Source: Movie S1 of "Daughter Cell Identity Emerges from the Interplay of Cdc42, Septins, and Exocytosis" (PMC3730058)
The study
The authors combine live-cell imaging and computer modelling in budding yeast to study how the polarity GTPase Cdc42, septins (filament-forming proteins) and exocytosis relate to each other during bud formation.

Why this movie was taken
It follows active Cdc42 and septins in untreated cells at 25°C, in four columns from left to right: wild type, bem2Δ, rga2Δ bem3Δ and rga1Δ rga2Δ bem3Δ. The deleted genes encode Cdc42 GTPase-activating proteins (GAPs), which promote Cdc42 inactivation. Each column has three rows: merge, Gic2PBD alone, septin alone. Gic2PBD-RFP (red in the merge) reports Cdc42-GTP, the active form; the septin marker (green in the merge) is Cdc3-GFP. Spinning-disk confocal microscopy. The printed clock runs from -20 to 20 min; time zero is probably bud emergence, but the movie caption does not say so. About 21 distinct time points suggests roughly 2 min between images. Scale bars 3 µm.

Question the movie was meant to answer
How do the location, amount and shape of the active Cdc42 and septin signals change over time, and do they differ between wild type and the GAP mutants?

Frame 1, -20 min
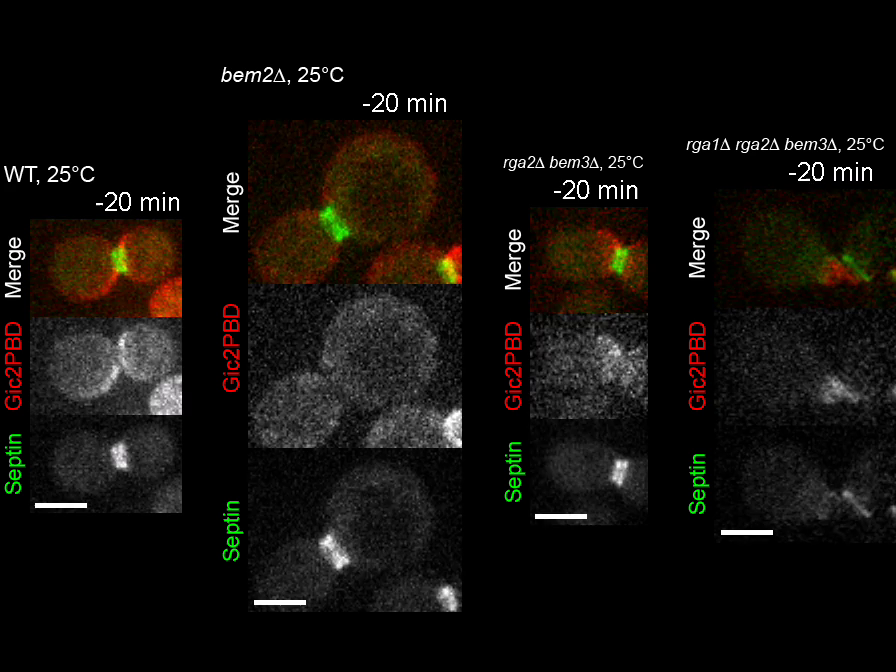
Budding yeast chooses one cortical site per cycle by concentrating the GTPase Cdc42 in its active form. Exchange factor activates Cdc42 and GAPs switch it off; from other work, Cdc42-GTP then directs actin, exocytosis and septin recruitment, and septins build the ring that becomes the collar at the bud neck. Septins are also thought to bring in GAPs, restraining the Cdc42 that recruited them. Removing different GAPs tests how inactivation shapes the Cdc42 patch and the ring.

These cells are still finishing the previous cycle. In wild type, bem2Δ and rga2Δ bem3Δ, Cdc3-GFP forms two parallel bands at the old mother-bud neck, the split double ring typical of cytokinesis. The triple mutant has a single thin bar there, probably one remaining ring seen edge-on, so it may be further along.

Active Cdc42 differs more. In wild type, Gic2PBD lines the cortex flanking the neck; in rga2Δ bem3Δ it is weakly enriched beside it. The large, round bem2Δ cell has only diffuse signal, so it has not visibly polarized. In the triple mutant, Gic2PBD already clusters against the old septin bar, consistent with loss of Rga1, which normally keeps Cdc42 inactive at the old division site.

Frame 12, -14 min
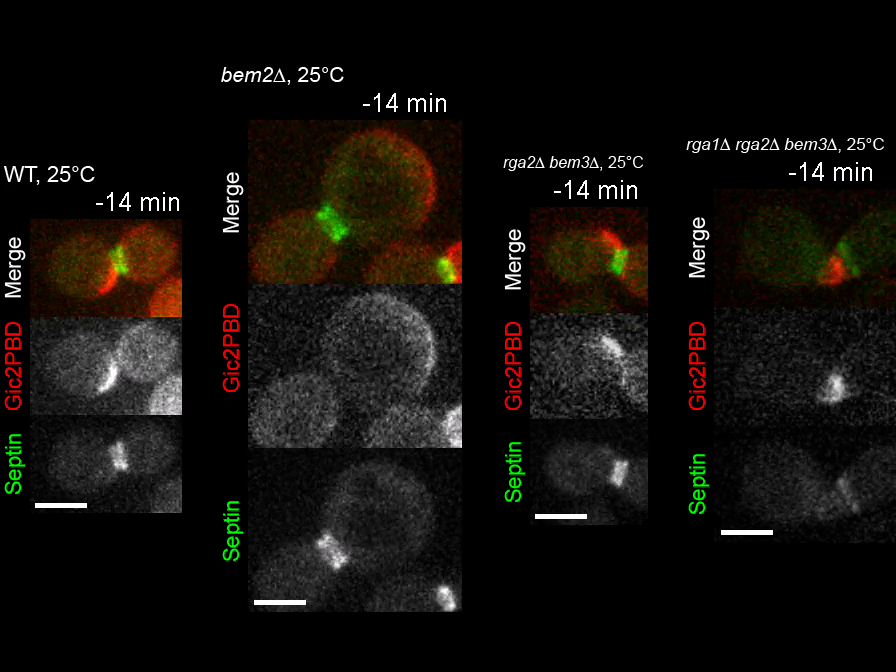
Polarity establishment is now under way: Cdc42-GTP is being gathered into one cortical domain per cell, probably by positive feedback in which active Cdc42 recruits more of its exchange factor through the scaffold Bem1. In wild type, Gic2PBD has gone from lining the neck-facing cortex of both cells to one patch beside the old septin ring; the patch is already present at -18 min and brightens steadily since. The rga2Δ bem3Δ cell concentrates active Cdc42 next to its neck too, but its patch spreads and tightens again, so it is not yet settled.

The bem2Δ cell now polarizes as well, on the side away from the neck, yet its Gic2PBD forms a weak, broad crescent. Less efficient Cdc42 inactivation at the edges could explain that breadth, though the cell's large size may contribute.

In the triple mutant, the cluster stays against the old division site and brightens by roughly 60% while the septin bar fades, suggesting old-ring disassembly, unless it left focus. No cell shows a new septin assembly at its Cdc42 patch, so Cdc42 polarizes first.

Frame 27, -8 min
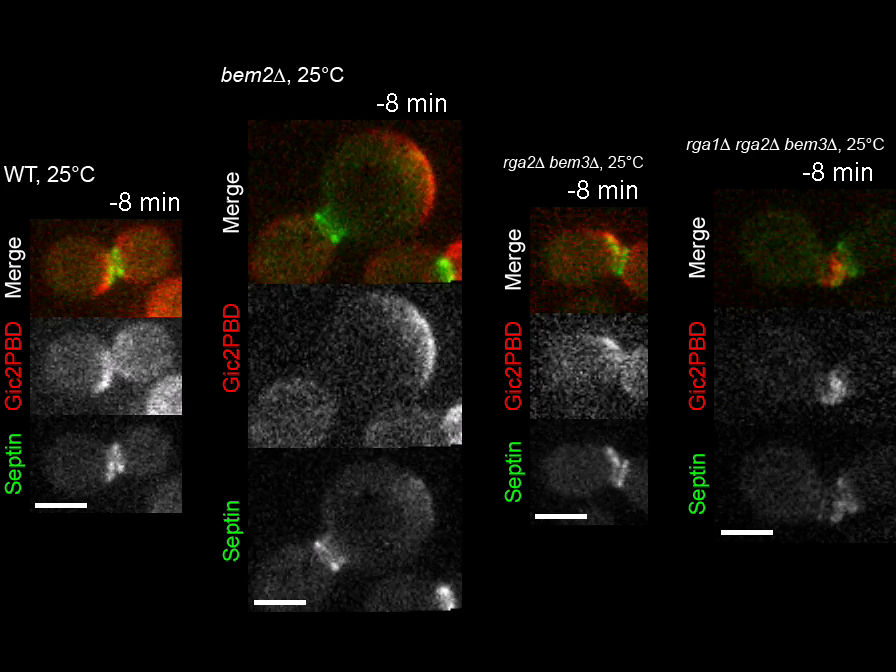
Septin recruitment to the new polarity sites has begun, about 10 min before time zero and after Cdc42 polarized. In wild type and rga2Δ bem3Δ, Cdc3-GFP now extends from the old neck ring onto the adjoining Cdc42 patch. In the triple mutant, irregular septin clumps gather around the Gic2PBD cluster. The bem2Δ crescent is far from its old ring, so the faint septin haze beneath it must be new recruitment, still spread over a wide cortex. Its old double ring meanwhile thins, mainly on the large cell's side, probably freeing subunits for reuse.

Active Cdc42 responds modestly as septins arrive: Gic2PBD sits about a fifth to a quarter below its peak in wild type, rga2Δ bem3Δ and the triple mutant. This is consistent with septin-linked negative feedback, with Rga1 or Bem2 as possible suppliers, but it is close to the frame-to-frame scatter and a focus shift could contribute. The bem2Δ crescent instead strengthens, while staying broad. No cell has an organized new septin ring yet.

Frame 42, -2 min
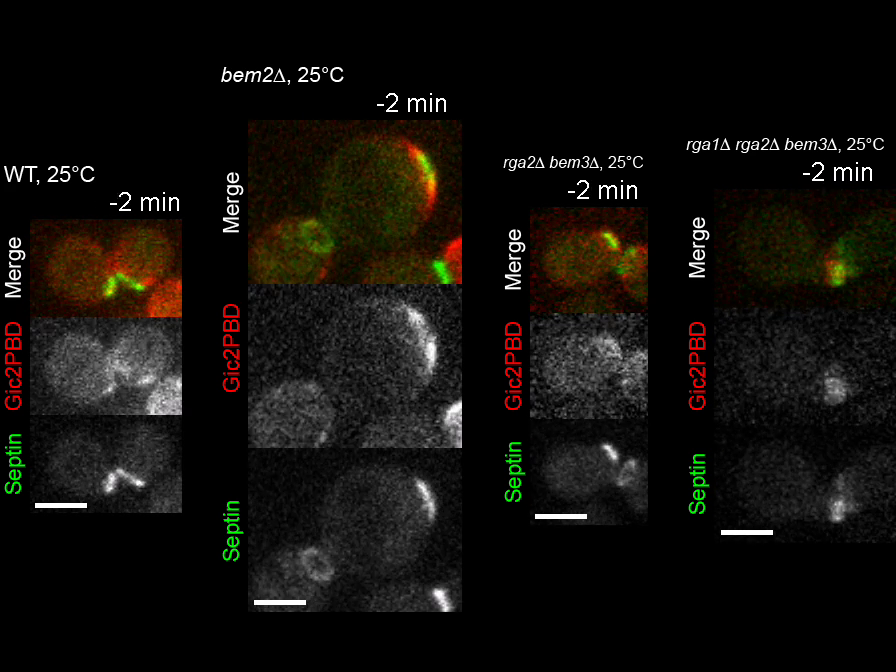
Septins now condense from loose recruitment into compact assemblies, as mother and daughter pivot apart. In wild type the cells hinge open between -8 and -4 min, and the double septin structure parts into two bars: a new one on the cell that carried the Cdc42 patch, and a thinner one on its partner that continues one band of the old division ring. The rga2Δ bem3Δ cell builds a crisp bar on its patch, separate from the fading old ring, which tilts into view on the partner.

Active Cdc42 then collapses in both: wild-type Gic2PBD holds steady until -6 min and is roughly halved by -4, while rga2Δ bem3Δ falls from -4 min. This fits septin-linked inhibition of Cdc42, and the double mutant's similar response suggests Rga2 and Bem3 are not essential for it.

In bem2Δ, septins gather into a thin arc within the crescent, yet Gic2PBD stays at its peak, consistent with weaker inactivation. Its old ring, now seen as an open circle, remains with the smaller cell. The triple mutant's septins become more compact directly over the active Cdc42 cluster, which dims gradually but stays distinct. No bud is evident yet.

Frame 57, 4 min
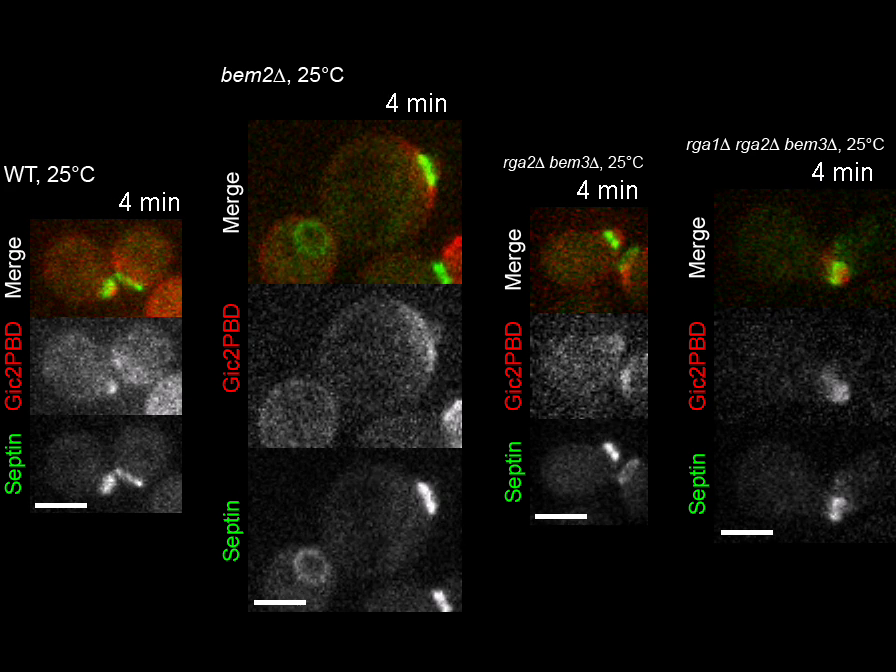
Septin assemblies are consolidating around time zero, and negative feedback on Cdc42 now shows in bem2Δ as well. As its thin Cdc3-GFP arc shortens and thickens into a dense bar about 2.1 µm long, Gic2PBD falls by roughly a third from its peak, with the remainder extending past the bar's ends. A neighbouring cell largely keeps its bright patch, so bleaching is unlikely. Losing Bem2 therefore seems to delay the drop in active Cdc42 rather than abolish it; other GAPs, perhaps Rga1 arriving with septins, could still act.

In wild type, active Cdc42 reaches its low at 0 min, the new septin bar brightens, and by 4 min a small Gic2PBD spot appears just outside it. Cdc42 may be re-concentrating in an emerging bud, although no bud outline is clear. The rga2Δ bem3Δ bar also brightens while its Gic2PBD stays weak; its partner cell now polarizes beside the old neck.

The triple mutant dips too: its Gic2PBD falls to about half its -14 min level at 0 min, a shallower low than in wild type, then recovers. By 2-4 min it is split by the septin bar into a mother-side streak and a rounder lobe beyond the bar. The restraint is thus weaker without Rga1, Rga2 and Bem3, but not absent.

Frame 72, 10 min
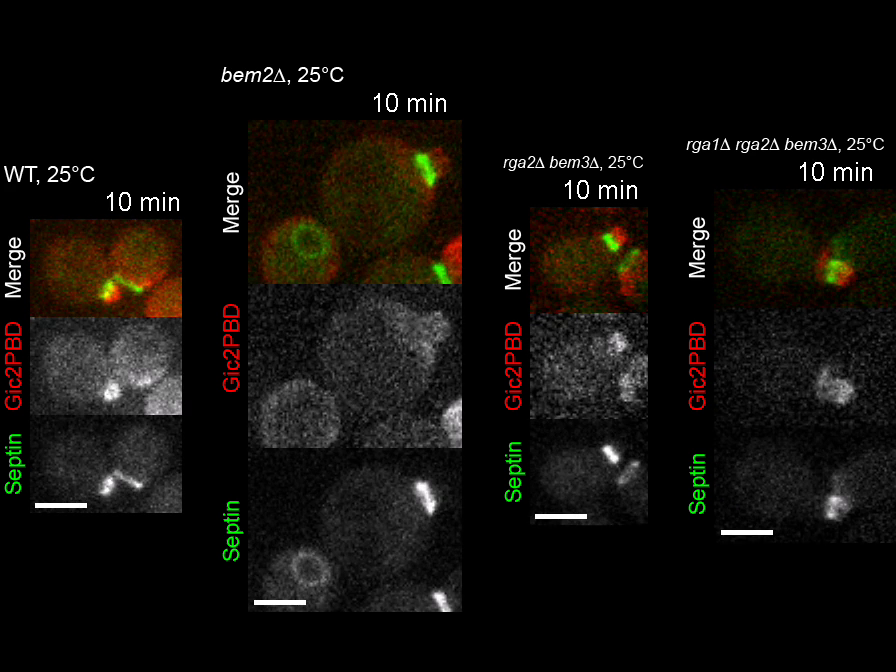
Bud growth is now beginning, and active Cdc42 moves to the bud side of the septins. In rga2Δ bem3Δ, Gic2PBD reappears just beyond the Cdc3-GFP bar by 6 min and becomes a compact, bud-sized spot. The wild-type spot strengthens similarly, mostly by 8 min, reaching about 1 µm across and supporting my earlier suggestion of an emerging bud. These bars are probably neck rings or collars seen edge-on. In earlier work and modelling, exocytosis opens a hole in the septin patch that relieves local inhibition of Cdc42 where the bud emerges (PMC7328677); the return of Gic2PBD beyond the bar fits that, though exocytosis is not imaged here.

The bem2Δ cell follows more slowly: its wide cortical crescent fades and, by 8-10 min, a small bulge with weak, diffuse Gic2PBD protrudes past the dense septin bar, some signal remaining on the mother side. Bem2 loss thus delays but does not prevent this separation.

The triple mutant is at least as far along in budding: its outer lobe is already rounded and larger than the wild-type spot by 8-10 min. Yet Gic2PBD also stays on the mother side of the uneven septin bar, so active Cdc42 is not cleanly confined to the bud.

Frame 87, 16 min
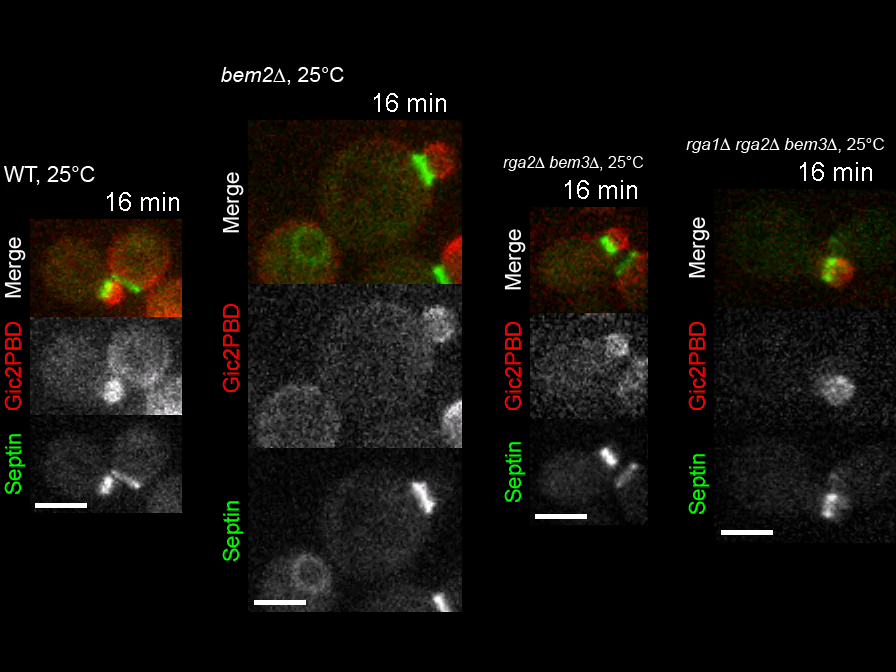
Buds are now enlarging, and in all four strains most active Cdc42 has become confined to the bud, with septins at its base. In wild type and rga2Δ bem3Δ, the Gic2PBD spot widens by 14 min into a small rounded bud, partly outlined at its edge in rga2Δ bem3Δ, so Cdc42-GTP probably lines much of the growing cortex. Membrane delivery can then expand the bud while the dense Cdc3-GFP bar stays at the neck.

The bem2Δ bud brightens and rounds up by 12-14 min as the last mother-side Gic2PBD fades, and at 16 min it is wider than the wild-type bud, in keeping with its longer septin bar. This late clearing strengthens the case for delay; remaining GAPs or competition from the bud's Cdc42 domain could drive it.

In the triple mutant, the mother-side signal shrinks to a short tail by 14 min and to a trace by 16, so confinement is late rather than absent. Its septins form a bar at the bud base, but fainter material still extends up to about 1 µm along the bud, unlike in wild type, suggesting incomplete septin organization.

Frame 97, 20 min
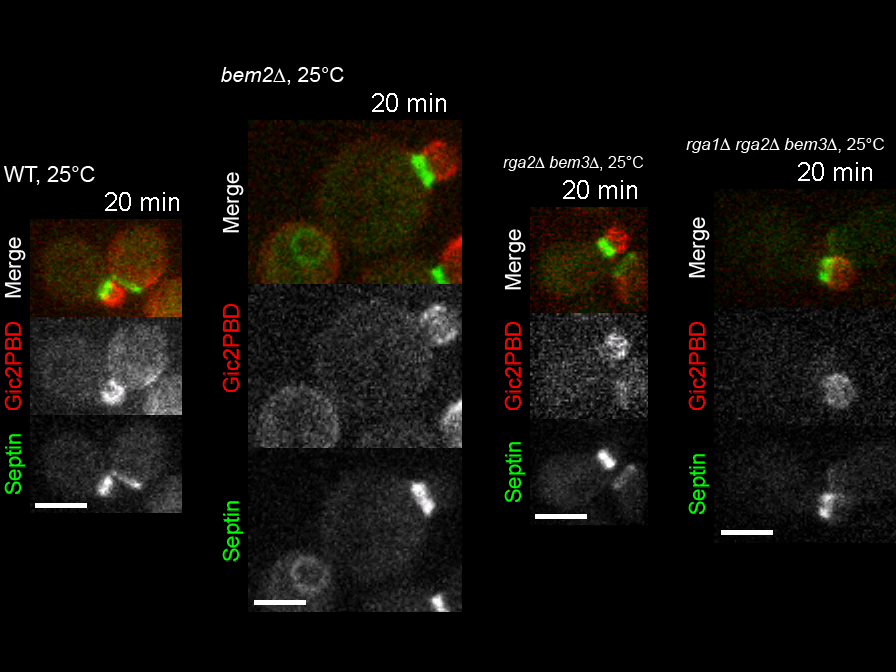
Active Cdc42 now spreads around the cortex of the growing buds, while septins hold the neck. In wild type, Gic2PBD goes from a filled spot to an incomplete, C-shaped rim at 20 min; the bem2Δ bud shows a rim over several frames, and the rga2Δ bem3Δ bud a patchier outline. This supports the earlier inference of cortical Cdc42-GTP, which would spread membrane delivery over much of the bud. Cdc3-GFP stays dense at each base, and Gic2PBD does not re-accumulate on the mother side in these three cells.

The triple mutant's bud also keeps its active Cdc42, and the last faint mother-side trace is lost by 20 min. The signal looks filled and patchy rather than rimmed, perhaps because of the focal plane. Its septins still form an uneven bar with fainter material along the bud, so confinement has recovered better than septin organization.

The bem2Δ and triple-mutant buds are the widest, about 2 µm against about 1.4 µm in the other two, matching their longer septin bars. Wild type's partner cell still carries its thin old ring and has no bud.

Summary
Budding yeast gathers Cdc42-GTP at one cortical site, where septins are recruited and a bud then grows. At -20 min, old septin structures mark the finished division. By -14 min, Cdc42 had polarized in all four cells, ahead of detectable new septin assembly. Septins joined the patches around -10 to -8 min and condensed by -2 to 4 min, while mother and daughter pivoted apart. Active Cdc42 then fell, reaching its low at 0 min in wild type and rga2Δ bem3Δ, only about halving in the triple mutant, and falling later in bem2Δ (low near 10 min). This order fits negative feedback in which septins help GAPs restrain Cdc42, although no GAP was imaged. From 4 to 10 min, Gic2PBD rose on the bud side of the septins, first as a compact spot; by 20 min it outlined the bud cortex, at least in part, in all but the triple mutant, where it looked filled. Septins stayed at the bud base, probably as a collar, while Cdc42-directed exocytosis, known from other work, would open the ring and expand the membrane beyond it (PMC7328677).

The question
The movie answers this partly. The location, shape and timing of the signals change clearly; amounts can be compared only within a cell, and each genotype has one main example. In wild type and rga2Δ bem3Δ, a compact patch forms, drops to about a quarter to a third as septins condense, then reappears in the bud (-8, 0, 10 min). The bem2Δ crescent is broad, is still near its peak at 0 min and clears from the mother side late (-8, 4, 10 min); its septins become a dense bar about 2.1 µm long, against about 1.2 µm in wild type. In the triple mutant, Cdc42 dips less and straddles clumped septins (0 to 14 min), is almost confined to the bud by 16 min, and leaves uneven septins at 20 min. The GAPs thus seem to affect timing, size and organization more than eventual confinement.

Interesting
1. In bem2Δ, the smaller cell keeps its old septin ring as an open circle from about -2 to 20 min, while its larger partner builds a new one. The partners in wild type and rga2Δ bem3Δ also keep a thin old ring to the end. Ring disassembly may follow each cell's own cycle state. The persistence is clear, the cause a guess; Cdc3-GFP with a G1/S marker would test it.

2. The triple mutant polarizes against its old division site, where septins then accumulate and the bud grows. Other work shows that Rga1 prevents polarization within that site (PMC7328677), so its loss is a likely cause. I am moderately sure; restoring Rga1 and staining bud scars in many cells would test it.

3. The triple mutant, lacking three GAPs, still loses about half its active Cdc42 at 0 min, just when wild type and rga2Δ bem3Δ reach their lows, whereas bem2Δ is then still near its peak. Bem2 may therefore supply much of the early inhibition. My confidence is low, with one cell each and possible focus drift; full-volume imaging of many cells with tagged Bem2 and Rga1 would test it.

